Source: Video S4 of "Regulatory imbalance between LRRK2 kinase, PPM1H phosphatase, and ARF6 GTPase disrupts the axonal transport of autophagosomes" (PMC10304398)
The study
The authors work with human iPSC-derived excitatory neurons (iNeurons, KOLF2.1J line, induced with NGN2) and mouse cortical neurons. They test how the Parkinson's-linked kinase LRRK2, which phosphorylates RAB GTPases, and the phosphatase PPM1H, which removes those phosphates, bear on the movement of autophagosomes along axons.

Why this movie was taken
It compares live axons of wild-type iNeurons (top panel, labelled WT) with iNeurons in which PPM1H was knocked out by CRISPR-Cas9 (bottom panel, labelled PPM1H KO). The neurons express EGFP-LC3 (shown in grey), which marks autophagic vesicles as bright spots over a diffuse axonal signal. Each panel is a stretch of mid-axon, more than 300 µm from the soma and more than 100 µm from the axon tip, imaged by spinning disk confocal at 21 days in culture, 1 frame per second for 5 min (clock in min:s). Scale bar 5 µm. Coloured arrowheads were added by the authors, apparently to follow individual vesicles; their colours are not explained, and which end faces the soma is not stated.

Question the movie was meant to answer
How do LC3-positive vesicles behave along the axon in each genotype, and does their movement differ between the two?

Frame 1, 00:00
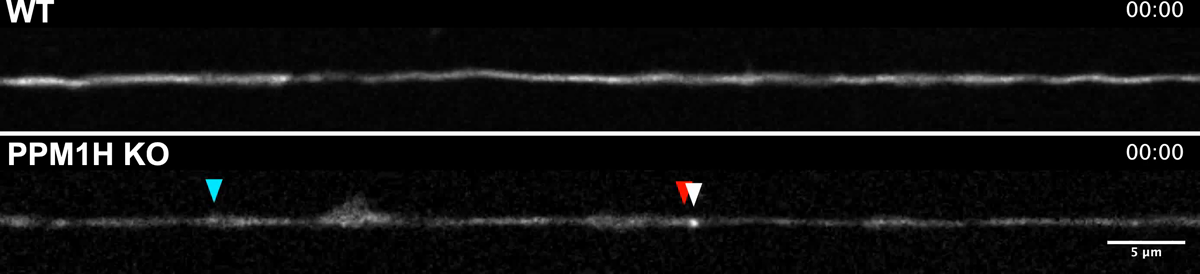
Each panel shows a stretch of mid-axon, the route autophagosomes take from distal sites of formation to the soma. Cytosolic EGFP-LC3 fills the axoplasm; LC3 conjugated to lipid on autophagic membranes concentrates into a punctum, so a bright spot reports an autophagic vesicle. From other work, axonal autophagosomes travel mostly retrograde on uniformly oriented microtubules, driven by dynein-dynactin and held to one direction by adaptors such as JIP proteins that restrain bound kinesin. They mature by fusing with lysosomes on the way, so steady transport supports degradation. LRRK2-phosphorylated RABs can recruit the adaptor JIP4, which activates kinesin unless ARF6 binds it and favours dynein [PMC12312394]. Without PPM1H to remove those phosphates, phospho-RABs should build up, and the test is whether dynein and kinesin then compete and stall the cargo.

At time zero the wild-type axon carries mainly diffuse LC3, with no distinct vesicle in this segment. The PPM1H KO axon holds one compact, bright punctum, just beyond a slightly thickened stretch. Two adjacent arrowheads there probably mean two vesicles lie close together, though only one is clearly resolved; a third marks a much fainter candidate beyond a broader swelling, perhaps a varicosity. Further along that side, a faint LC3 spot that the authors did not mark may be another small organelle. One frame cannot tell a paused vesicle from a moving one, nor show direction.

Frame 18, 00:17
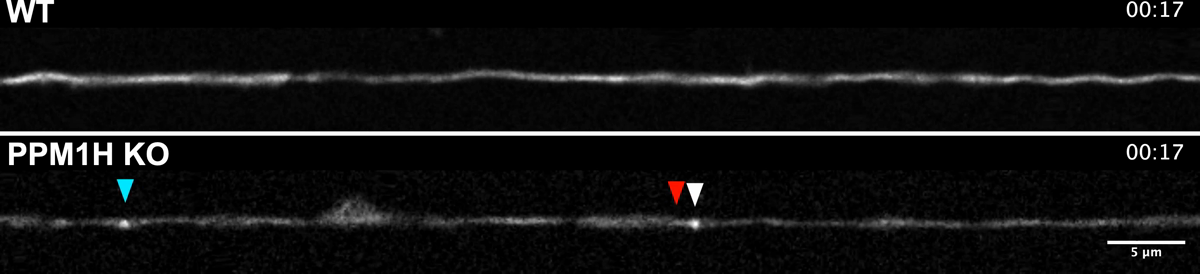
In the knockout axon, one vesicle switches from pausing to a motor-driven run while its neighbour stays stalled. The faint candidate beyond the swelling is now confirmed as a vesicle: it holds still for about 6 s, then travels away from the swelling at a mean of roughly 0.7-0.8 µm/s, slowing after about 14 s, having covered nearly 6 µm. That speed and persistence fit microtubule motors rather than diffusion, but dynein or kinesin cannot be assigned without knowing where the soma lies. Its punctum sharpens during the run, probably because it comes into focus rather than by gaining LC3.

The brighter vesicle stays within a fraction of a micrometre of its start, so the motors on it are inactive, opposed or tethered. The nearby third track shifts about 0.5 µm early and then holds, though its vesicle is barely resolved. Motor opposition could explain such pauses, but wild-type autophagosomes also pause. The wild-type segment still shows no compact vesicle, yet it is not idle: a broad, dim swell of LC3, some 2 µm long and only about 15-30% above the local axoplasm, drifts steadily at about 0.7 µm/s in the same direction as the knockout runner. It may be an organelle out of focus or poor in LC3, or a pulse of axoplasm; the authors do not mark it, so I do not count it as a vesicle.

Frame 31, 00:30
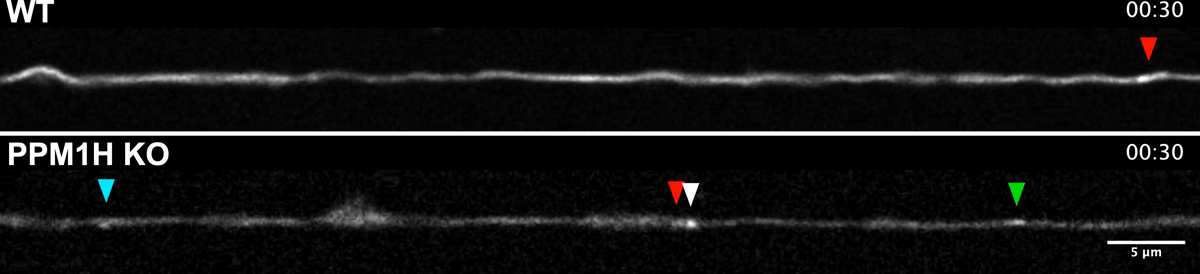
Both axons now carry a vesicle on a processive run. In the knockout, a faint LC3-positive vesicle enters at about 00:24 and covers roughly 10 µm in 6 s, speeding up from about 1.2 to over 2 µm/s toward the stalled pair. That is fast, but plausible for motors working unopposed. It shares its direction with the earlier runner, which now only creeps about 1 µm in 13 s as its punctum fades. The bright neighbour shifts by perhaps 0.3 µm and the third track holds. Losing PPM1H therefore does not disable transport outright: stalling here seems to depend on the individual vesicle or its local track, as variable motor engagement would predict.

The wild-type segment gets its first distinct vesicle at about 00:28, moving at roughly 1.2 µm/s. Its LC3 signal is elongated at entry, from motion during exposure, a stretched organelle or two close vesicles. Common polarity suggests retrograde dynein runs, but soma position is unknown, and 2 s is too short to compare genotypes.

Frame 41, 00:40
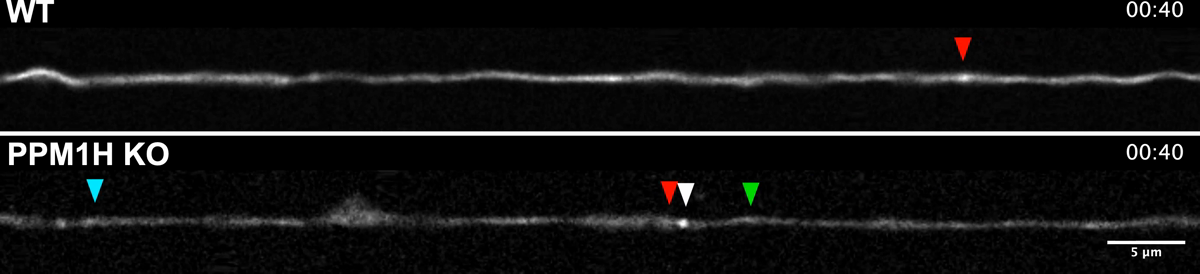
Both axons sustain motor-driven transport in the same direction across the panels, while the two central vesicles of the knockout make little net progress. The wild-type vesicle covers about 12 µm in 10 s without reversing: it nearly pauses around 00:32-00:33, runs at about 2 µm/s, then slows to about 0.7 µm/s. Its LC3 signal stays elongated even when it barely moves, which weakens motion blur as the explanation and favours a stretched organelle or closely spaced vesicles; by 00:40 it is a compact spot.

The knockout's faint runner covers about 17 µm, also nearly pausing at 00:32-00:33, then reaching 2 µm/s or more and closing to about 4 µm from the central pair. The bright vesicle steps about 0.7 µm in the runners' direction by 00:32, some 1 µm from where it began, then only jitters by 0.3-0.4 µm. Its neighbour now separates as a dim spot along one edge of the thickened stretch and creeps the same way at less than 0.1 µm/s. Brief steps and slow creep could come from contested motors or from movement on a tether. The earliest runner slips back slightly, then advances about 1 µm after 00:34.

So far, the knockout's contrast lies in which vesicles engage productively rather than in top speed, though one wild-type vesicle is a thin comparison.

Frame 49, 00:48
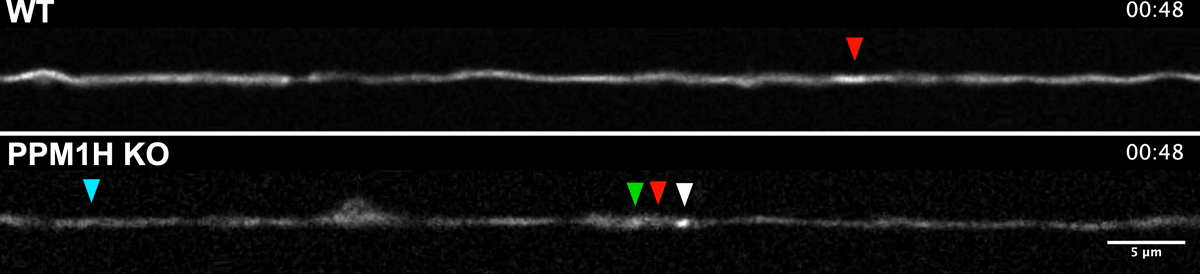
In the knockout axon, the faint runner passes the bright stalled vesicle without setting it moving. It covers about 7.5 µm in 8 s, slowing from over 2 µm/s to about 0.1-0.5 µm/s by 00:45-00:47, when it overlaps the dim neighbour within the thickened stretch, and then pulls ahead again. That neighbour simply keeps creeping in the same direction at under 0.1 µm/s, so the encounter neither carries it along nor frees it. The two vesicles may have made brief contact or shared a crowded microtubule, but both are faint. The bright vesicle only jitters by 0.2-0.3 µm, so the axon is not blocked here. This favours a hold on that particular vesicle, such as opposed motors or a tether, although the runner could have used a parallel microtubule. The earliest runner also creeps on, by about half a micrometre.

The wild-type vesicle advances about 7 µm with no clear reversal. It nearly stops at 00:43-00:45, then accelerates to about 2 µm/s. Short pauses therefore occur with PPM1H present; prolonged slow or stalled phases are the stronger contrast.

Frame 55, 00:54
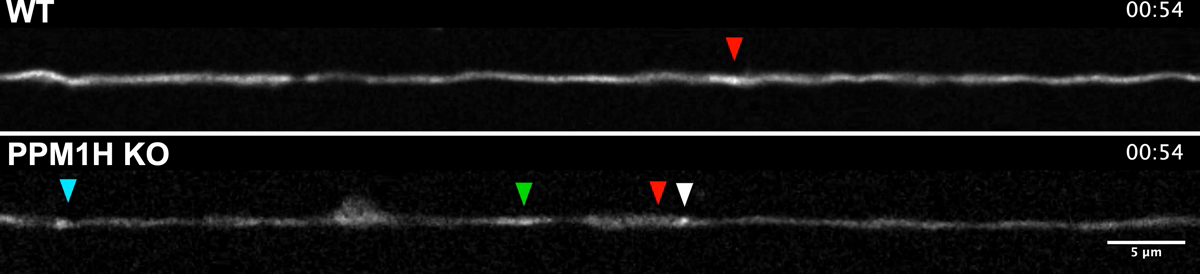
The knockout axon again releases one vesicle from a short pause while holding others in place. The faint runner hops about 2 µm, then pauses for about 2 s (00:49-00:51) near the far edge of the thickened stretch, and leaves at about 2 µm/s, covering roughly 7 µm in all. It has now slowed twice here, so this stretch may locally hinder transport, perhaps through crowded organelles or microtubule ends; one vesicle cannot establish that. The earliest runner speeds up after its long creep, closing the last 1.3 µm or so in about 2 s, and reaches the faint LC3 spot that has sat at that place since the movie began. The two signals now overlap. Slow cargo can therefore pick up speed again, consistent with shifting motor balance, but an organelle or obstacle already at that spot could be what receives or stops it. The bright vesicle and its dim neighbour gain almost no distance.

The wild-type vesicle advances nearly 8 µm (mean about 1.3 µm/s) without reversing, alternating between about 0.4 and 2.4 µm/s. It passes a small bend or bulge in the axon without lasting arrest, so variable speed is compatible with efficient net transport.

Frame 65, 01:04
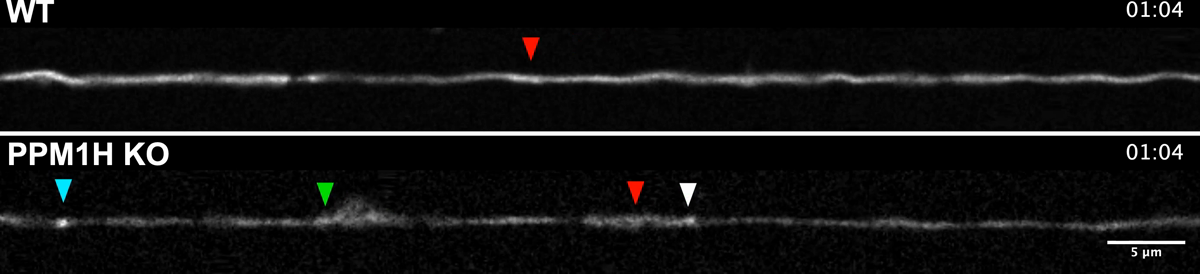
In the knockout axon, vesicles keep switching between runs and slow phases independently of each other. The faint runner covers about 13 µm, entering the swelling at 2-3 µm/s and crossing most of it by 01:00, then slows to about 0.5 µm/s as it leaves the far side. A probable varicosity could slow cargo through crowded organelles or less continuous microtubules, an explanation that does not require PPM1H loss, but the fast entry suggests the hindrance, if any, is local to its exit.

The dim neighbour creeps until about 01:01, then advances nearly 1 µm in 3 s in the same direction. The bright vesicle shows no net advance, so the two are not locked together. The earliest runner stops where the older LC3 spot sat, and the joint spot now stands nearly three times further above the axoplasm than the older spot alone. That supports two organelles sharing one site; apposition and fusion cannot be told apart.

The wild-type vesicle also nearly pauses, for about 3 s, but still covers 13 µm without reversing, ending at nearly 3 µm/s. Recovery from pauses, rather than their absence, distinguishes it so far.

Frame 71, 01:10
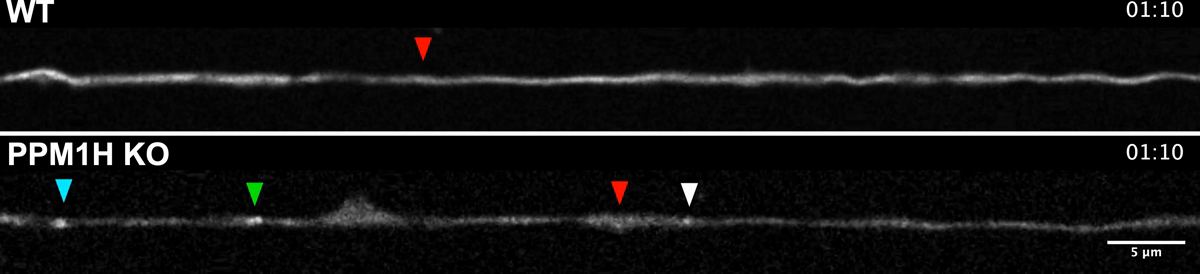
In the knockout axon, the faint runner stays slow after leaving the swelling, so crowding inside that probable varicosity cannot be the whole explanation. The vesicle covers about 4.5 µm in 6 s in uneven steps (roughly 0.5-1.3 µm/s), never regaining its earlier 2 µm/s, and halts in the last second. Its LC3 punctum is distinct again, supporting the tracking through the swelling. Fewer engaged dyneins, opposing kinesin or local microtubule breaks could each produce this stuttering.

The poorly resolved neighbour creeps on about 1 µm until 01:08, then stops. The bright vesicle only jitters, and the earliest runner slips forward about 0.25 µm and back, as a tether or balanced motors might allow.

The wild-type vesicle travels about 7 µm without clear reversal, slowing from about 2.5 µm/s to a near-stop at 01:07-01:09 before restarting at about 0.8 µm/s. Again its pause is brief, but it remains a single wild-type example.

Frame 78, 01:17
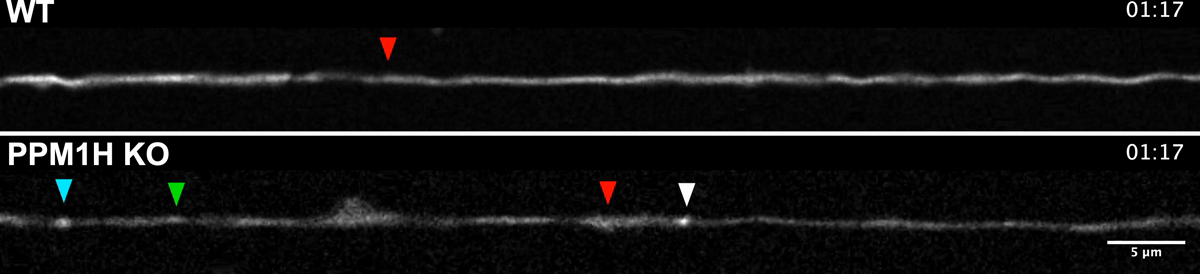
The two axons briefly swap behaviour: the wild-type vesicle halts and slips backward while the knockout's faint runner restarts. The wild-type vesicle advances about 2 µm until 01:12, then drifts back by roughly 1 µm by 01:17, against its earlier direction and not yet resolved. Its LC3 signal is elongated and only modestly above the axoplasm here, so the distance is approximate. Long interruptions and backward movement evidently do not require PPM1H loss, which weakens my earlier contrast based on brief wild-type pauses. An opposing motor could pull it back, as could elastic recoil of a tethered or obstructed organelle.

The knockout runner holds until 01:12, creeps, then from 01:14 moves at 0.8-1.6 µm/s, covering about 5 µm in its original direction. Its punctum is compact while slow and dim once moving, probably from motion during exposure or focus change rather than LC3 loss. Restarting the same way suggests one motor type regained control, with no reversal to indicate the opposing motor winning.

The dim neighbour creeps about 0.8 µm, while the bright vesicle and the earliest runner remain stalled.

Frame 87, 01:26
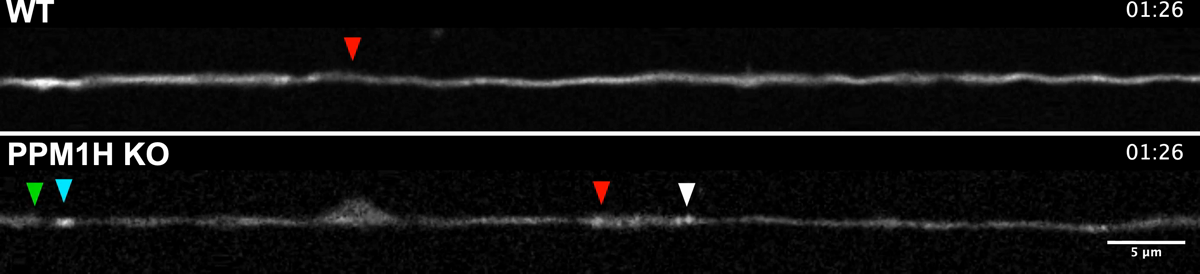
In the knockout axon, the faint runner catches and passes the parked earliest runner without setting it moving, the second time it has slowed while overlapping another vesicle. Its compact LC3 punctum moves slowly until 01:20, then accelerates to about 2 µm/s and dims. During the overlap (about 01:23-01:25) it seems to gain only a few tenths of a micrometre, then leaves in the same direction at nearly 2 µm/s, covering some 9 µm in all. Brief contact, or a shared obstacle such as a microtubule end, could explain the repeated slowing. The two are not resolved while they overlap, so the length of the delay rests on the authors' tracking, and nothing here shows fusion. The stationary vesicle again seems held individually rather than by a blocked axon. The bright vesicle stays put and its dim neighbour creeps about 0.4 µm.

The wild-type vesicle keeps slipping back until about 01:19-01:20, some 1-2 µm in all, then turns and runs in its original direction, covering 4-5 µm by 01:26. Wild-type cargo can therefore reverse and still recover within about 10 s, leaving how long the setback lasts, rather than whether it occurs, as the possible difference.

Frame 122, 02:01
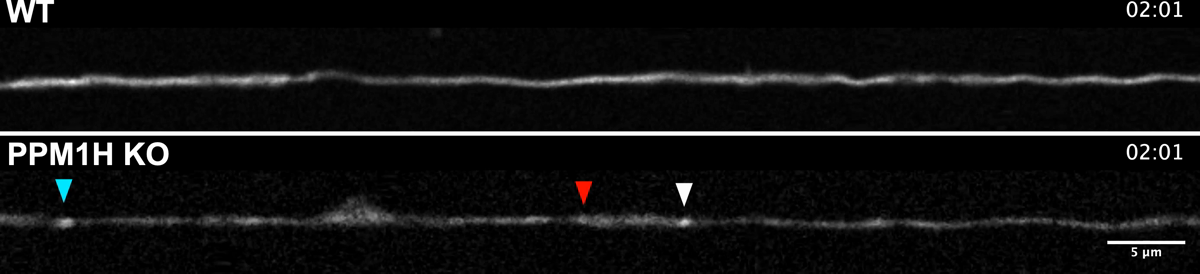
The wild-type axon completes its delivery while the knockout keeps its stalled cargo. After its reversal and restart, the wild-type vesicle accelerates, averaging about 1.4 µm/s until 01:32 and 2.1 µm/s until 01:38, and leaves the segment by 01:40. Its LC3 punctum brightens against the axoplasm on the way, supporting the track. No distinct vesicle replaces it.

The knockout's faint runner has also left, by about 01:28. Each vesicle crossed about 75 µm, in roughly 71 s for the wild-type one and 63 s for the knockout one, pauses included, averaging 1.1-1.2 µm/s. Productive motor engagement therefore does not need PPM1H, and this runner shows no speed deficit.

The three remaining knockout vesicles barely progress. The bright one and the earliest runner keep compact puncta within about 0.2 µm of their positions for 35 s. The dim neighbour shifts about 0.3 µm, holds from 01:32, then advances roughly 0.8 µm after 01:55. Balanced dynein and kinesin could produce this, but so could tethering or too few active motors; none shows a sustained reversal.

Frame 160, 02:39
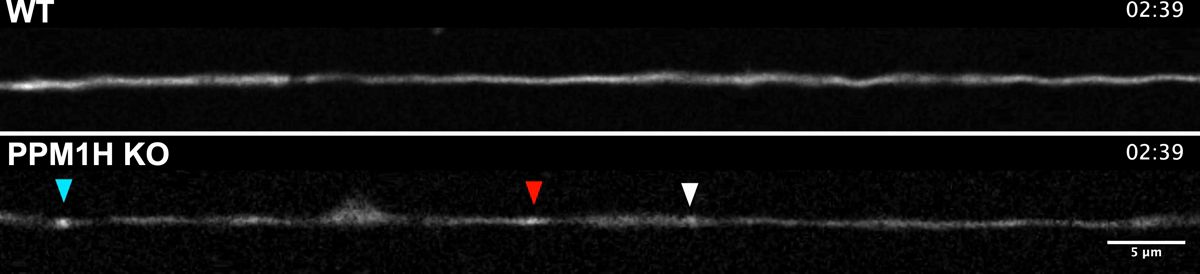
In the knockout axon, the vesicle that had been poorly resolved breaks into a run, but the run is short. It leaves the thickened stretch in the same direction as the earlier runners, gaining about 2.5 µm by 02:07 (mean roughly 0.4 µm/s). It then creeps about 0.6 µm until 02:26 and stops before the swelling. Motors can therefore re-engage after two minutes of slow creep and stalls, but something soon halts them again: opposition, too few active dyneins, or a local obstacle. The vesicle stops where a faint LC3-rich patch was already present at 02:01, so it may have met another organelle. Its clearer punctum could partly be overlap, and fusion cannot be inferred.

The bright vesicle mostly jitters, ending about 0.4 µm back against the runners' direction, too little to call a sustained reversal. The earliest runner stays compact and fixed.

The wild-type axon shows no new distinct vesicle; only another broad, dim swell of LC3 appears after about 02:30, drifting the usual way. It adds nothing on stalling, and its cleared segment partly reflects sparse traffic.

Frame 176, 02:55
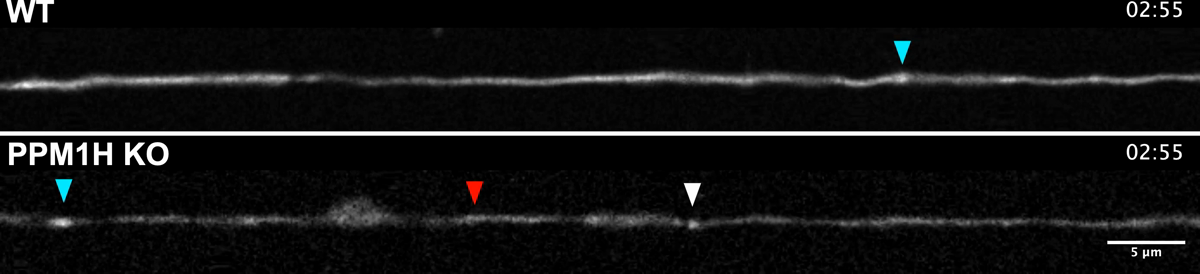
Wild-type transport resumes with a new vesicle that enters at about 02:44 and runs the same way as the first. It covers roughly 18 µm in 11 s, near 1.8 µm/s at first and about 1.2 µm/s by the end, without an obvious pause. This second example of persistent unidirectional movement fits one motor type staying in control, and a shared direction suggests retrograde, though the soma is unmarked.

In the knockout, the neighbour that stopped before the swelling holds until 02:44, steps about 2 µm onward by 02:47, then creeps at roughly 0.1-0.3 µm/s. A diffuse LC3 patch remains behind it, so its clearer punctum earlier probably reflected overlap, with no sign of fusion. Its repeated failure to sustain a run suggests unstable or opposed motor engagement.

The bright vesicle slips about 0.3 µm forward, then about 0.5 µm back, as balanced motors or a tether would allow. The earliest runner stays fixed.

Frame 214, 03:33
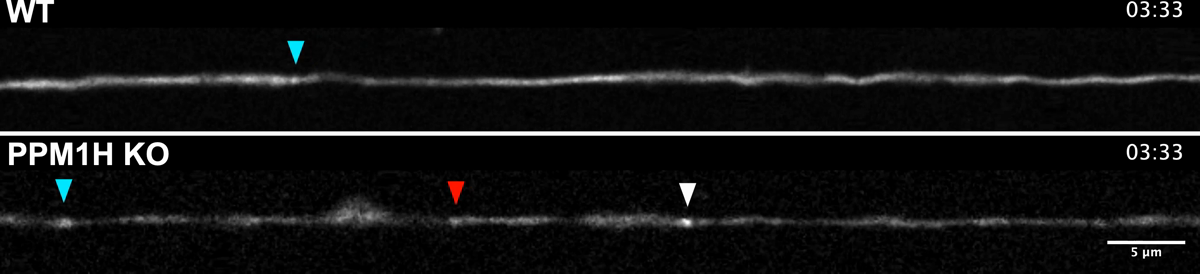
The second wild-type vesicle keeps net transport going by recovering from slow phases and short reversals. It covers about 39 µm in 38 s (mean near 1.0 µm/s). After moving at about 1.2 µm/s it slows, reaches a small kink in the axon, and at 03:08 its compact, bright LC3 punctum jumps back about 1.4 µm within 1 s. It turns forward again at once, makes almost no net progress from 03:14 to 03:20, with another backslip of about 0.6 µm at 03:17, and resumes the original way at 1.6-1.8 µm/s. So a vesicle in an axon with PPM1H can move both ways. A brief pull by the opposing motor or elastic recoil at the kink could explain the jump; what stands out is how fast the original direction wins again.

In the knockout, the bright vesicle shifts about 0.5 µm back, then about 0.8 µm forward overall, finishing only 0.3 µm ahead. Opposed motors could produce this shuttling, as could a loose tether or confined diffusion. Its neighbour, still stopped short of the swelling, gains about 0.6 µm, slips back by a similar amount, then edges forward again. The earliest runner remains fixed. A much fainter, unmarked LC3 signal also seems to enter at about 03:08 and move some 10 µm the same way before it is lost. The three slow cargoes still contrast with the productive wild-type run, though each genotype offers few vesicles.

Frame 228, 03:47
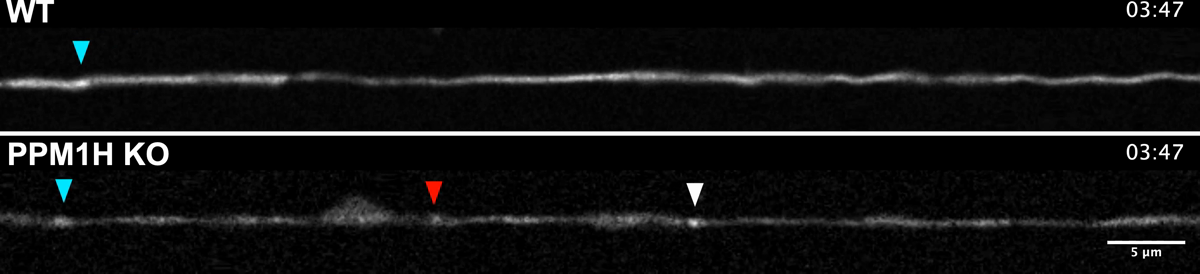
The second wild-type vesicle recovers once more from a slow phase and nears the far end of the segment. It covers about 14 µm in 14 s (mean near 1.0 µm/s): roughly 1.7 µm/s until 03:35, only about 0.2 µm/s until 03:38, about 0.6 µm/s until 03:42, then 1.4-1.6 µm/s. Its LC3 punctum is compact and bright around the slowdown, supporting the track. The stepwise recovery without sampled reversal could reflect engaged dyneins rebuilding force or the vesicle clearing an obstacle, if this direction is retrograde.

In the knockout, the vesicle short of the swelling hops about 1.5 µm between 03:35 and 03:38, then stalls again and slips back about 0.2 µm. Its motors can still start runs but not sustain them. Meanwhile, the bright vesicle drifts about 0.6 µm against the runners' direction by 03:42 and holds there. Opposing kinesin could cause that drift, but it remains within the range of a loose tether. The earliest runner stays fixed.

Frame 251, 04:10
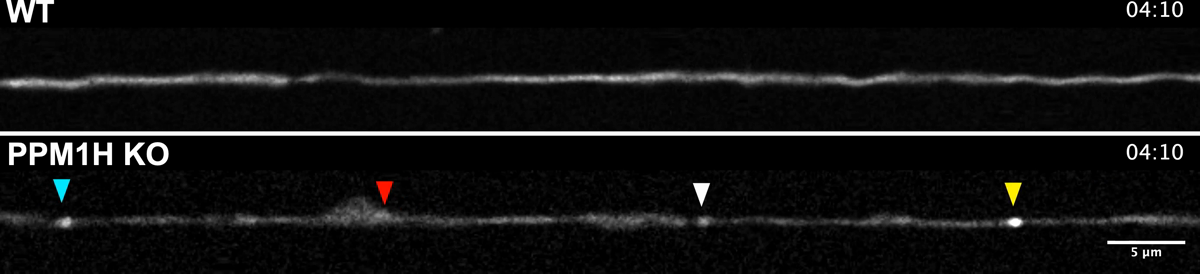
The wild-type axon completes a second delivery. The vesicle leaves the segment at about 1.2 µm/s just after 03:51, having crossed some 75 µm in roughly 68 s, close to the first one's average despite slow phases.

The knockout axon receives a new vesicle by 03:55, whose LC3 punctum is far brighter than the others. It may carry more lipidated LC3, or have less EGFP quenched by acidification, though focus could contribute. It takes the runners' direction, covering about 11 µm in 15 s: 0.8 µm/s, then 0.3 µm/s until 04:02, then 0.9-1.0 µm/s. Motors thus drive both bright and faint cargo without PPM1H, though this vesicle is slower so far.

The vesicle short of the swelling holds until 04:06, then advances about 3 µm to the swelling's edge, where its punctum blurs into local LC3. Its motors were therefore held back, not lost. The long-stalled central vesicle drifts another 0.4 µm or so against the runners, compatible with kinesin opposition or a loose tether. The earliest runner stays fixed.

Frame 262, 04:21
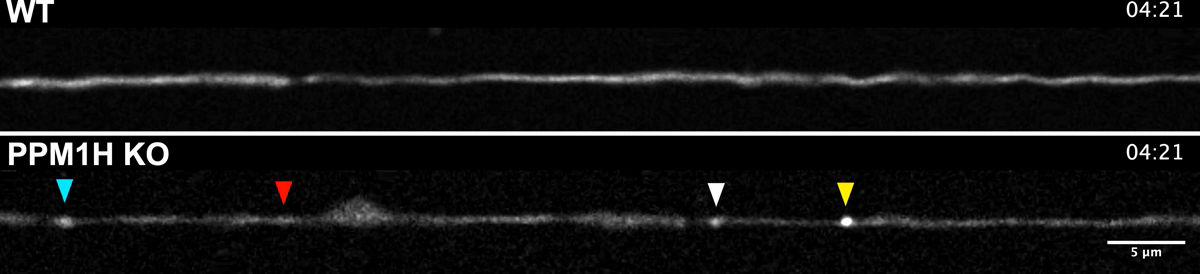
In the knockout axon, two vesicles make productive runs while the long-stalled central one slowly backs away from their direction. The bright newcomer covers about 11 µm, mostly at 0.5-1.1 µm/s, then reaches about 2 µm/s after 04:19 as it clears a mildly LC3-rich stretch. Its earlier slowness was therefore not a fixed limit; motor engagement or the local track probably changed.

The vesicle that kept stopping near the swelling crosses it by about 04:14, travels 6.5 µm in all, and stops again by 04:19. Its punctum is faint, so this rests largely on the tracking. The swelling is passable, yet the run still fails beyond it.

The central vesicle drifts another 0.9 µm, making nearly 2 µm since 03:33, while its neighbouring thickened stretch stays put. This steady creep weakens the loose-tether explanation and fits slow, contested motor movement, possibly kinesin narrowly outpulling dynein. The earliest runner stays fixed, and the wild-type segment shows no distinct vesicle.

